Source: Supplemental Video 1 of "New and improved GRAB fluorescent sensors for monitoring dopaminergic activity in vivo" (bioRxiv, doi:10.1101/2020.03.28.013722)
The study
The authors engineer genetically encoded fluorescent dopamine (DA) sensors, built from a dopamine receptor and a fluorescent protein, and test them in cultured cells, mouse brain and living Drosophila.

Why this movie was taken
To compare two green sensors, first-generation DA1m and second-generation DA2m, in the olfactory mushroom body (MB) of living adult female flies under a two-photon microscope (2PM). The sensor is expressed in dopaminergic neurons (DAN); KC means Kenyon cell. Sensor fluorescence reports extracellular DA. The movie is an animated slide. Top: set-up drawing, green DA2m images with the MB medial lobe enlarged (γ2-γ5 outlined; bars 20 µm), and a synapse drawing. Bottom: three sections, odor (isoamyl acetate, 1 s), body shock (500 ms) and perfusion of 100 µM DA, each with a pseudocolour ΔF/F0 map (probably DA2m; not labelled) and traces for DA2m (green) and DA1m (blue, a plotting colour only) from one labelled compartment. Colour scales and time bars differ between sections. Sampling was 6.7 Hz (odor, shock) and 1 Hz (perfusion); playback speed is not stated.

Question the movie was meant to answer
Does sensor fluorescence change with each stimulus, where in the medial lobe and with what time course, and how do the two sensors compare?

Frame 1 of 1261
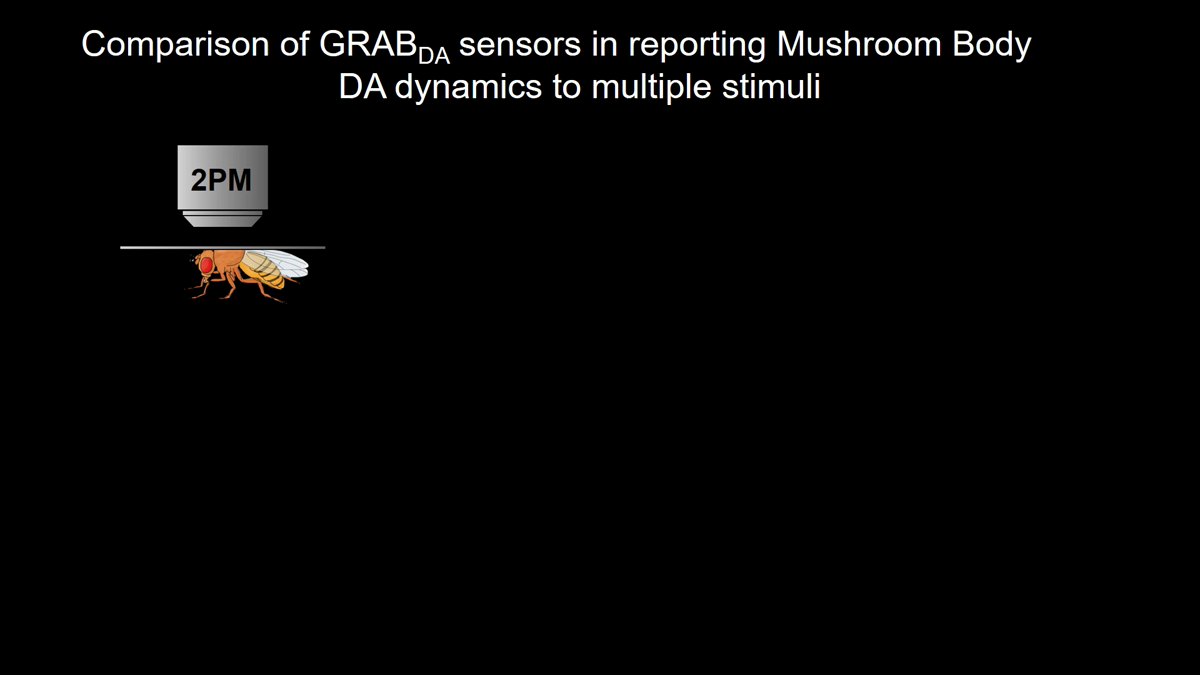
The mushroom body is the fly brain's main centre for learning about odors. From other work, Kenyon cells carry odor identity along parallel axons into the lobes, where dopaminergic neurons divide those axons into compartments such as γ2 to γ5. In each compartment, dopamine acts on Kenyon-cell receptors and changes, largely through cAMP, how strongly those cells drive output neurons, so an odor gains good or bad value. Reuptake by the dopamine transporter then helps end the signal.

Here the dopaminergic neurons themselves carry the sensor, a dopamine receptor fused to a fluorescent protein that brightens when dopamine binds. It therefore reports dopamine outside the membrane, close to where it is released, rather than the neurons' firing. Odor and body shock will test release evoked through the fly's own circuits; perfused dopamine bypasses release and tests how far the sensor can respond. Comparing DA2m with DA1m asks how much the readout depends on the sensor.

For now, the fly is only drawn, mounted beneath the two-photon objective, with no brain image, map or trace yet. The frame therefore says nothing about resting dopamine or any response; the lobe's baseline has still to be shown.

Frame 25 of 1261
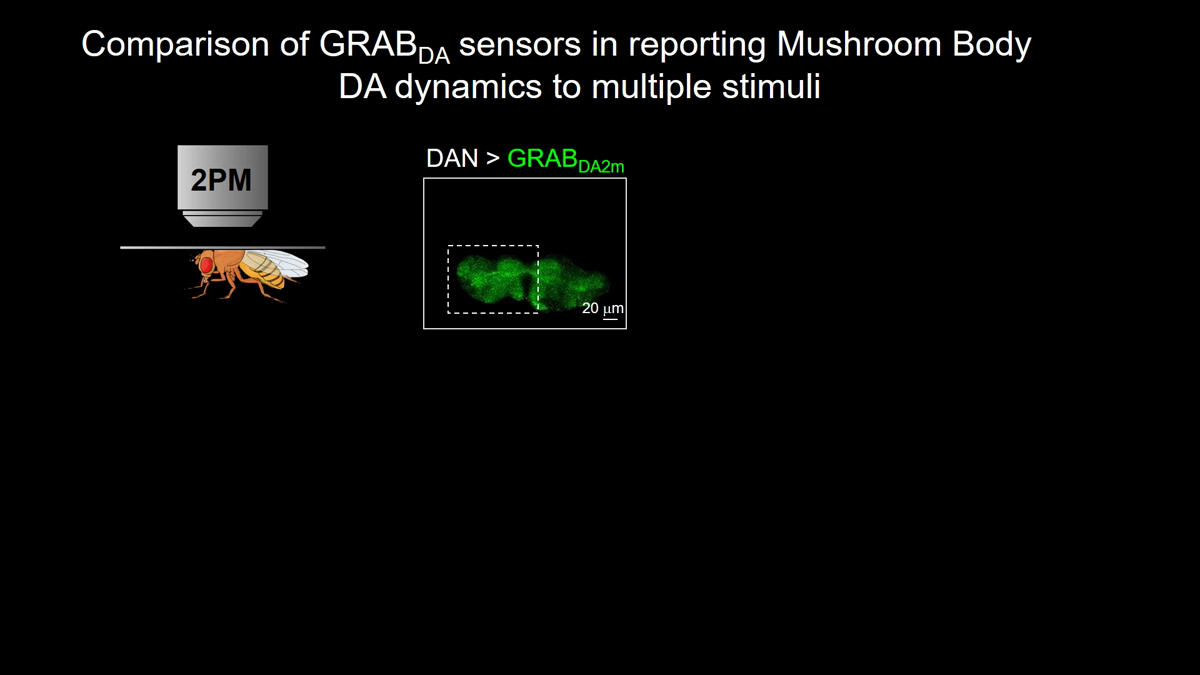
Dopaminergic axons fill the medial lobes densely enough for DA2m in their membranes to outline the neuropil. The sensor marks two lobed masses, each roughly 100 µm long, on either side of a narrow dark cleft. These are probably the left and right medial lobes meeting at the brain's midline, with one boxed for closer study. From other work, the dopaminergic cell bodies lie outside the lobes and send in axons that branch finely within particular compartments, which would explain a diffuse, grainy signal rather than a few separate fibres.

The signal is uneven, with brighter patches and strands, but this cannot yet be read as a dopamine map. Resting brightness combines how much sensor each axon carries, how densely the axons are packed and how much sensor is already bound to dopamine. Only change relative to this baseline, ΔF/F0, largely removes the first two. This is a reference image without a stimulus, so no release is shown.

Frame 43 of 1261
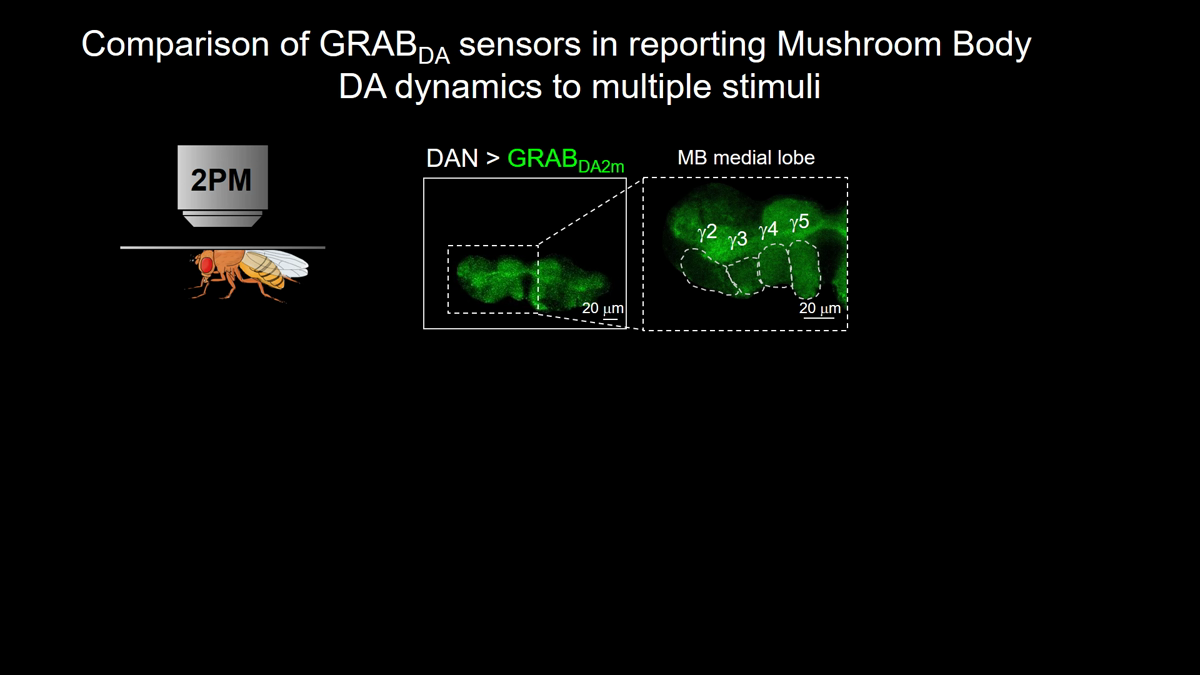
The lobe's dopamine supply is divided into territories, and the enlargement outlines four of them, γ2 to γ5, each some 20-40 µm across and ending with γ5 beside the dark cleft. That order, with γ5 medial, supports reading the cleft as the midline. A labelled strand crosses toward the other lobe, probably dopaminergic axons, many of which innervate both hemispheres.

From other work, PPL1 dopaminergic neurons supply γ2 and PAM neurons supply γ3 to γ5. Punishment tends to recruit γ2 and γ3, while sugar reward recruits γ4 and γ5, so one odor-carrying Kenyon-cell axon can receive different teaching signals along its length.

DA2m is dimmest in γ2 and stronger in γ3 to γ5. Fewer axons or weaker sensor expression could explain this, so it does not show that γ2 holds less dopamine. The brighter neuropil outside the outlines probably belongs to other lobes. This is still anatomy, with no release shown.

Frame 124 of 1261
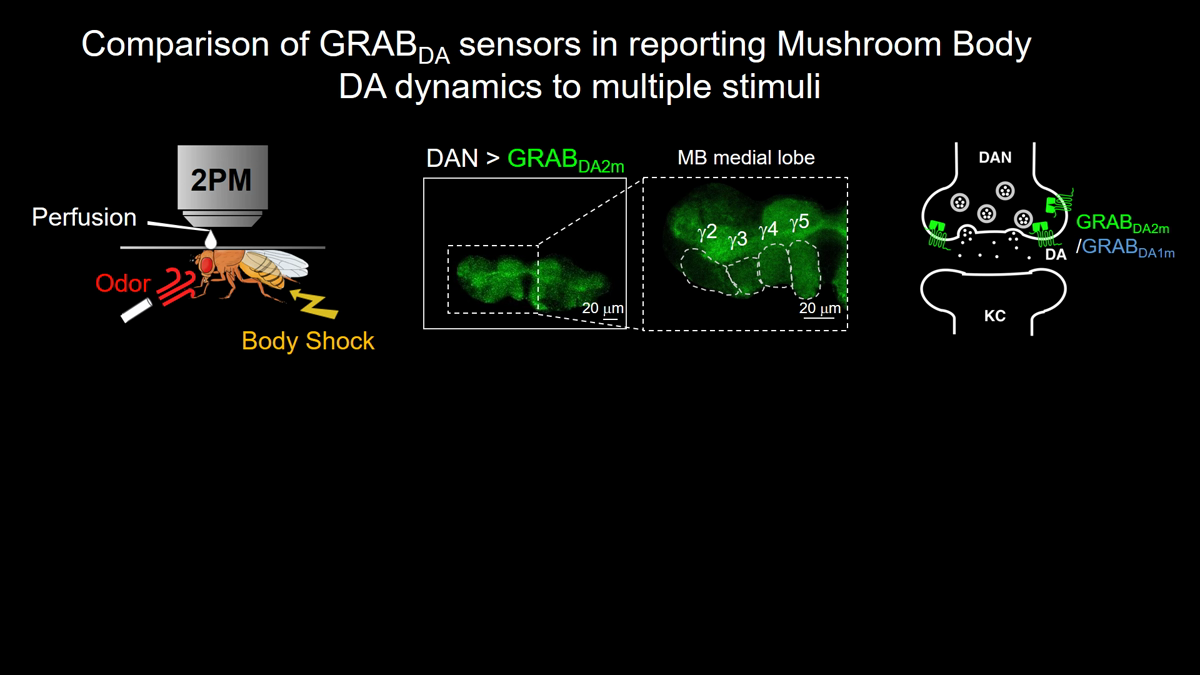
Dopamine in each compartment leaves the dopaminergic terminal by vesicle fusion and crosses a narrow gap to the Kenyon cell. The synapse drawing now adds this step, placing DA2m or DA1m in the releasing membrane beside the fusion sites, with the fluorescent protein inside the terminal. Dopamine binding outside probably shifts the receptor's helices, which changes the fluorescent protein's surroundings and brightens it. The sensor thus samples released dopamine, including any that spreads beyond the gap, but not the Kenyon cell's response.

The three stimuli, also only drawn, enter at different points. From other work, odor travels from antennal receptor neurons through projection neurons to Kenyon cells, which can excite dopaminergic neurons in return. Body shock reaches them through ascending pathways from the nerve cord. Perfused dopamine must diffuse into the neuropil, and transporters may remove some on the way.

The lobe image is unchanged, so no release is shown yet.

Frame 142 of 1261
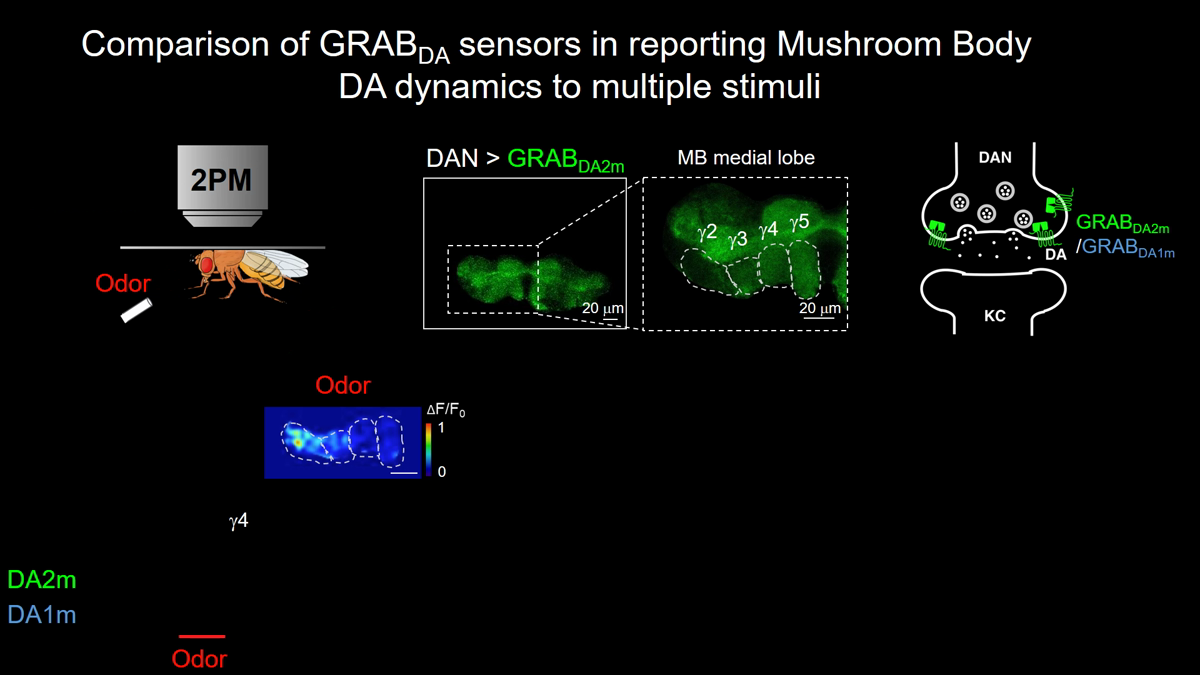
Dopamine signal already appears uneven along the lobe, apparently before the odor arrives: the tube is drawn without its plume, and the traces have not started. On a ΔF/F0 scale of 0 to 1, γ2 is patchily raised, with one spot at roughly 0.7-0.8. γ3 is more weakly raised, while γ4 and γ5 stay near baseline.

This could be ongoing release. From other work, γ2 and γ3 dopaminergic neurons fluctuate together as a fly moves or struggles, often opposite to γ4 and γ5, and the pattern here would fit that. However, γ2 was also the dimmest compartment at rest, so small shifts or noise divided by a low F0 would look large, and a patchy hotspot is what that might produce. A single map cannot separate these.

The γ4 label marks where the sensors will be compared, so its quiet start gives a clean baseline. No odor response is shown yet.

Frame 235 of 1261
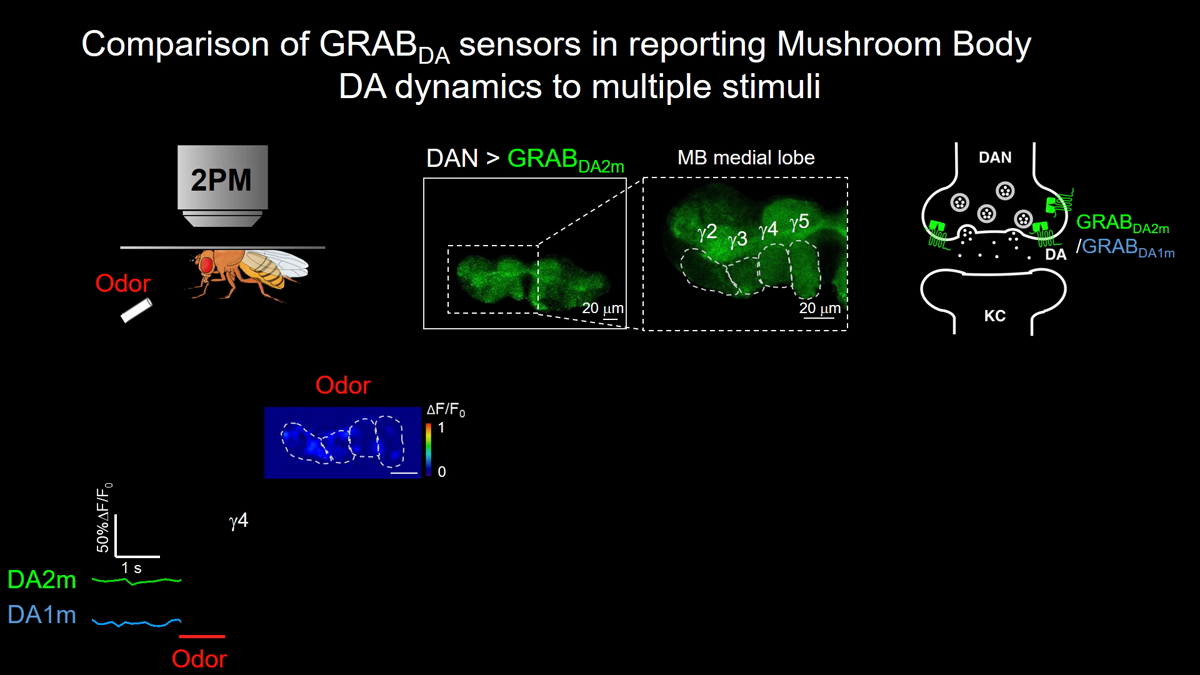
Dopamine in γ4 holds steady before the odor. Over about 2 s of trace leading up to the odor bar, both sensors wander by only a few percent ΔF/F0, so any later rise can be judged against a flat start.

The map opened less quietly. γ2 and γ3 rose together to about 0.3 on average, with patches near 0.4 in γ3 and 0.6 in γ2. γ4 joined briefly and more weakly, at about 0.2, while γ5 hardly changed. All had fallen to scattered weak spots within about 0.7 s, if map and traces run together, and stayed low until the odor.

Joint filling weakens the idea of random noise over a dim γ2 baseline. It could be a spontaneous burst; dopaminergic activity in γ2 and γ3 follows walking in other work (PMC7873103). But it sits at the very start of the recording, so a response to imaging being switched on, or settling of tissue or sensor, is also possible. The fall is quicker than DA2m's 1.3 s half-decay in cultured cells (PMC7672611), so movement may contribute. It is not an odor response.

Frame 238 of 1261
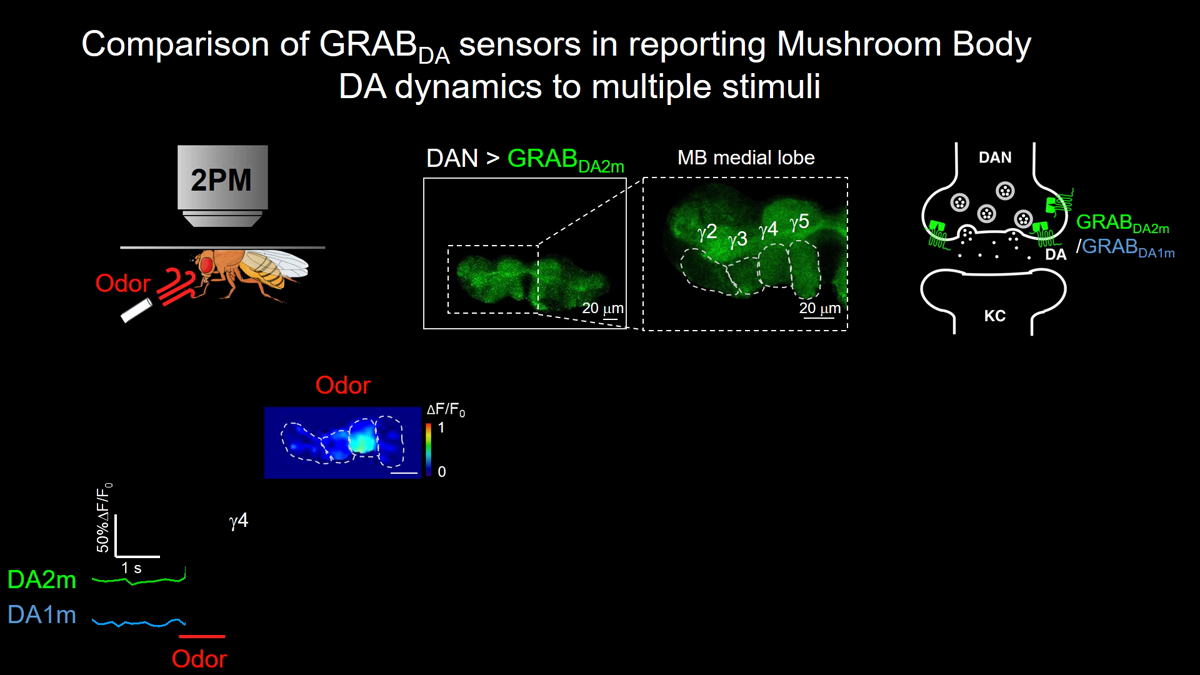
Odor makes the dopaminergic neurons of γ4 release dopamine almost at once. About 0.1 s into the odor bar, γ4 has gone from near baseline to about 0.3 ΔF/F0 on average, with patches near 0.45. γ3 has only weak signal, γ2 scattered spots like those before the odor, and γ5 stays near baseline.

Kenyon-cell axons carry the odor message through all four compartments, so release that starts in γ4 suggests that its dopaminergic neurons are especially quickly or strongly driven by this odor, probably through Kenyon-cell acetylcholine, which excites dopaminergic neurons in other work (PMC5425253), or other inputs. The sharp edge at γ5 suggests that little dopamine has spread there yet. γ3's faint rise could be weak release or spillover.

The activity that opened the recording was strongest in γ2 and γ3, so this is a different pattern, which supports an odor response. DA2m's trace has just turned upward, while DA1m's has not risen. One sample is too little to compare the sensors or to say where the response will end up, and the traces may come from different flies.

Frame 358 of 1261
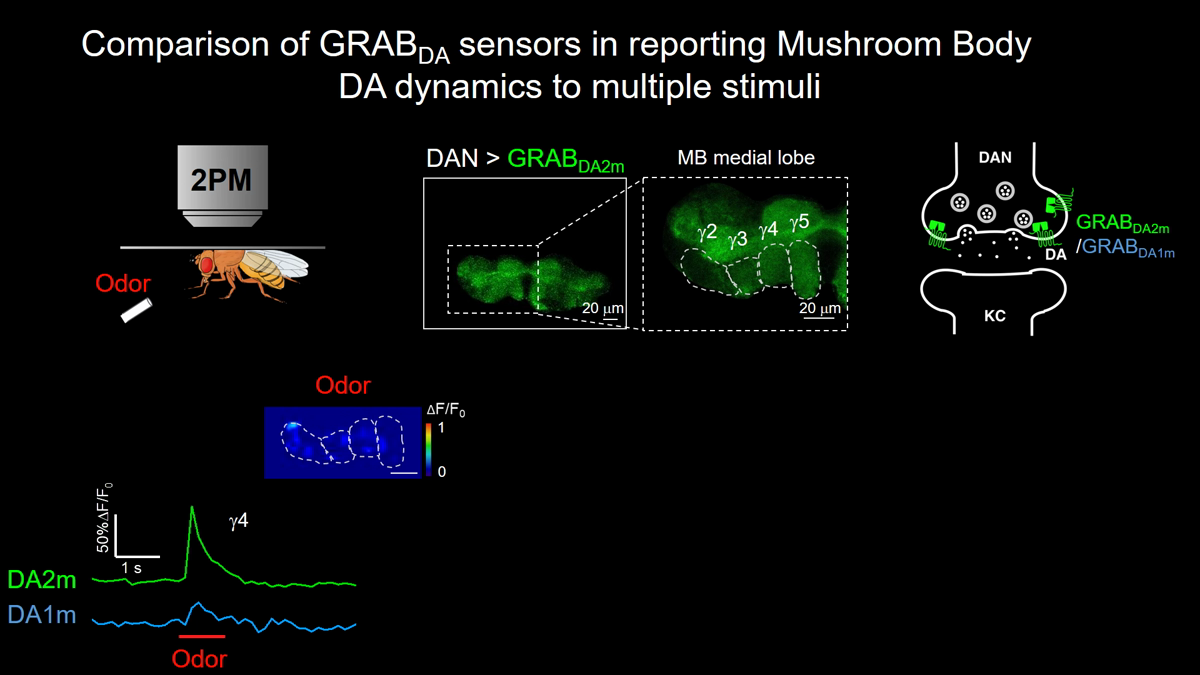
Odor-evoked dopamine signal spreads well beyond γ4 and lasts longest in γ2. In the map, γ4 peaks about 0.2 s after odor onset, at roughly 0.6 ΔF/F0 on average and 0.9 in places, while γ2 and γ3 reach about 0.3. γ4 is near baseline by about 0.5 s, yet γ2 climbs to about 0.4, with spots near 0.9; both γ2 and γ3 are almost clear by about 1 s. γ5 rises only faintly and briefly. The later γ2 wave could be release through a slower route, or by neurons reporting the fly's reaction to the odor. However, signal reaches past γ2's upper outline while its lower margin stays dark, so tissue movement over a dim baseline may enlarge it.

The γ4 traces show a brief pulse. DA2m peaks near 85-90% at about 0.3 s, halves within another 0.2 s or so, and nears baseline roughly a second after its peak. Release is therefore probably weighted toward odor onset, through adaptation or autoreceptor braking, with reuptake and diffusion removing dopamine. DA1m reaches only about 23%, perhaps one sample later, as expected from DA2m's larger maximal brightening (340% against 90% in cultured cells, PMC7672611). γ4 fades faster in the map than in the trace, so the trace may be an average. Afterwards γ2 only flickers in spots.

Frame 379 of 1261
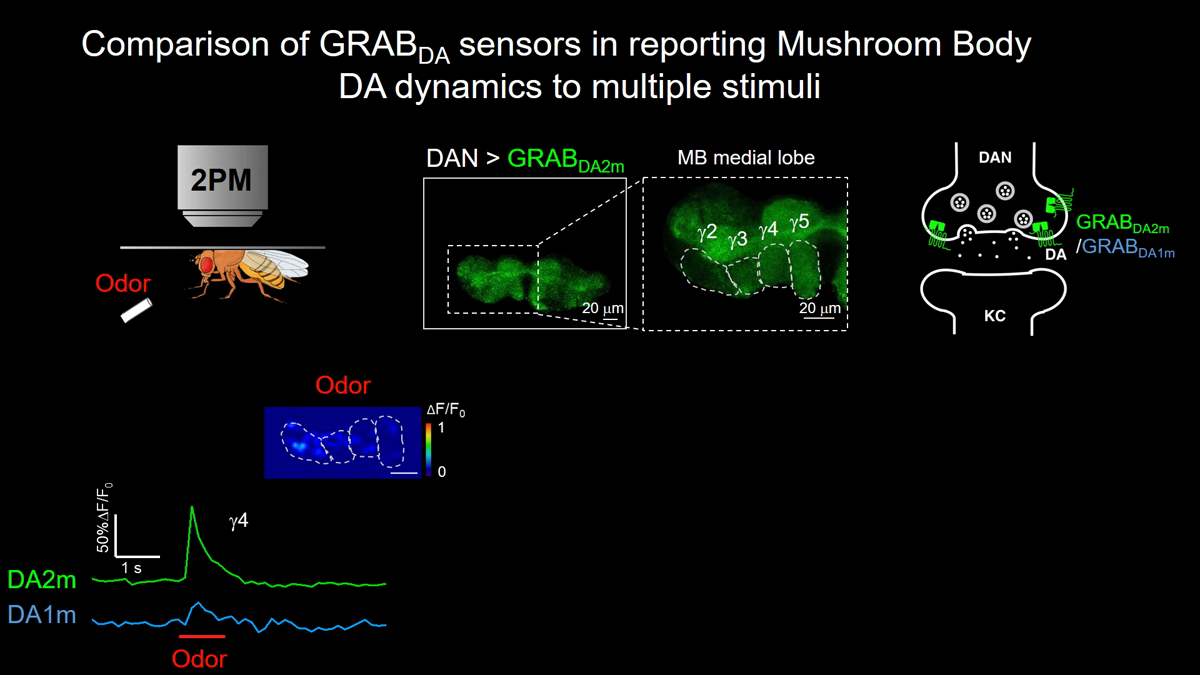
Dopamine in γ4 has settled back to its pre-odor level and stays there. Over another 0.7 s or so, to about 3.6 s after the odor ends, both sensors wander by only a few percent ΔF/F0. The trace shows no second rise after odor offset, so these γ4 dopaminergic neurons seem to respond to the odor's arrival without a clear off-response or lasting release. The full recovery also shows that dopamine is cleared and that DA2m lets go of it, leaving the compartment ready to report another pulse.

γ2 and γ3 still show weak spots, mostly below about 0.4, that change between neighbouring samples, although one in γ2 recurs at the same place. Such local, rapid changes fit noise or slight movement over γ2's dim baseline better than coordinated release, though a small active site is possible. Neither compartment repeats the broad filling seen during the odor.

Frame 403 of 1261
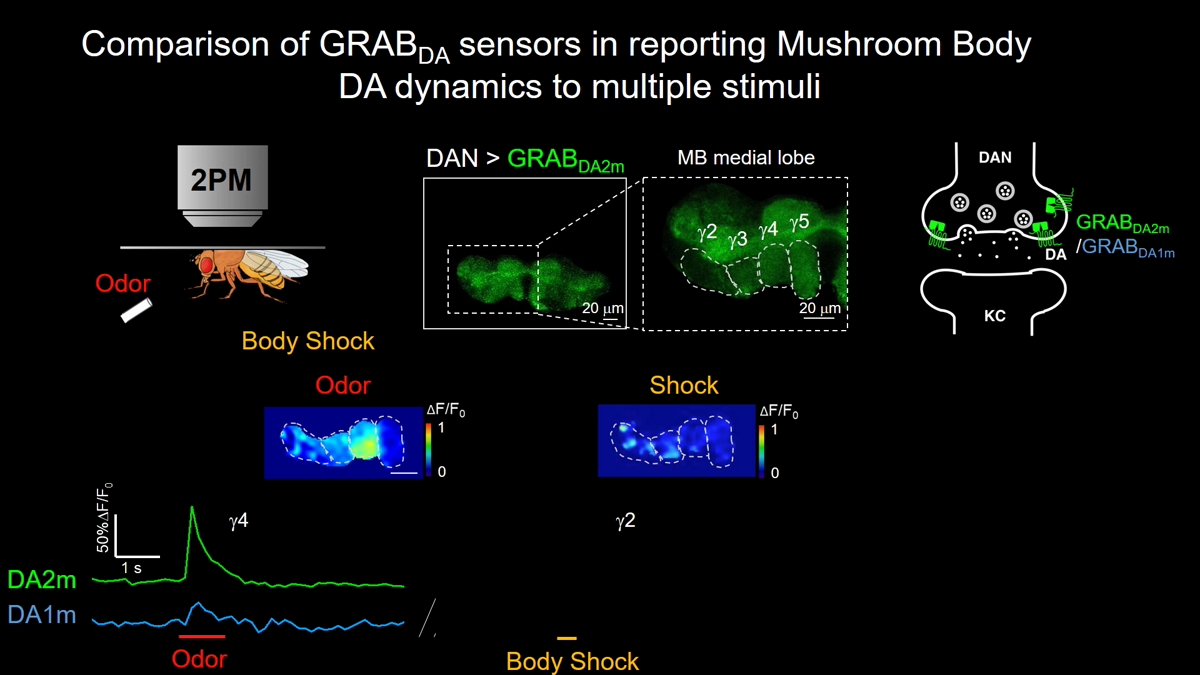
The odor response in γ4 is over: both sensors stay at baseline until the traces end, about 4 s after odor offset. The odor map nevertheless shows γ4 raised again, at roughly 0.45 ΔF/F0 on average and 0.7 at its brightest. Without a matching rise in the trace, this is probably a held response image rather than a second release. It also shows γ3 at about 0.3, γ2 patchily at about 0.2 and γ5 near 0.1. That agrees with the odor-time map, in which γ2 and γ3 brightened along with γ4. Here γ4 clearly leads, so γ2's late, strong wave is diluted in this image, perhaps because it varies between trials or fell partly outside the moments shown.

The test now moves to punishment, with γ2 chosen for comparison, as its PPL1 supply would predict. Apparently before the shock, γ2 and γ3 already carry scattered spots, up to about 0.4, while γ4 and γ5 are quieter. This resembles the pre-odor map, so a shock response must fill γ2 beyond these patches. No shock-evoked release is shown yet.

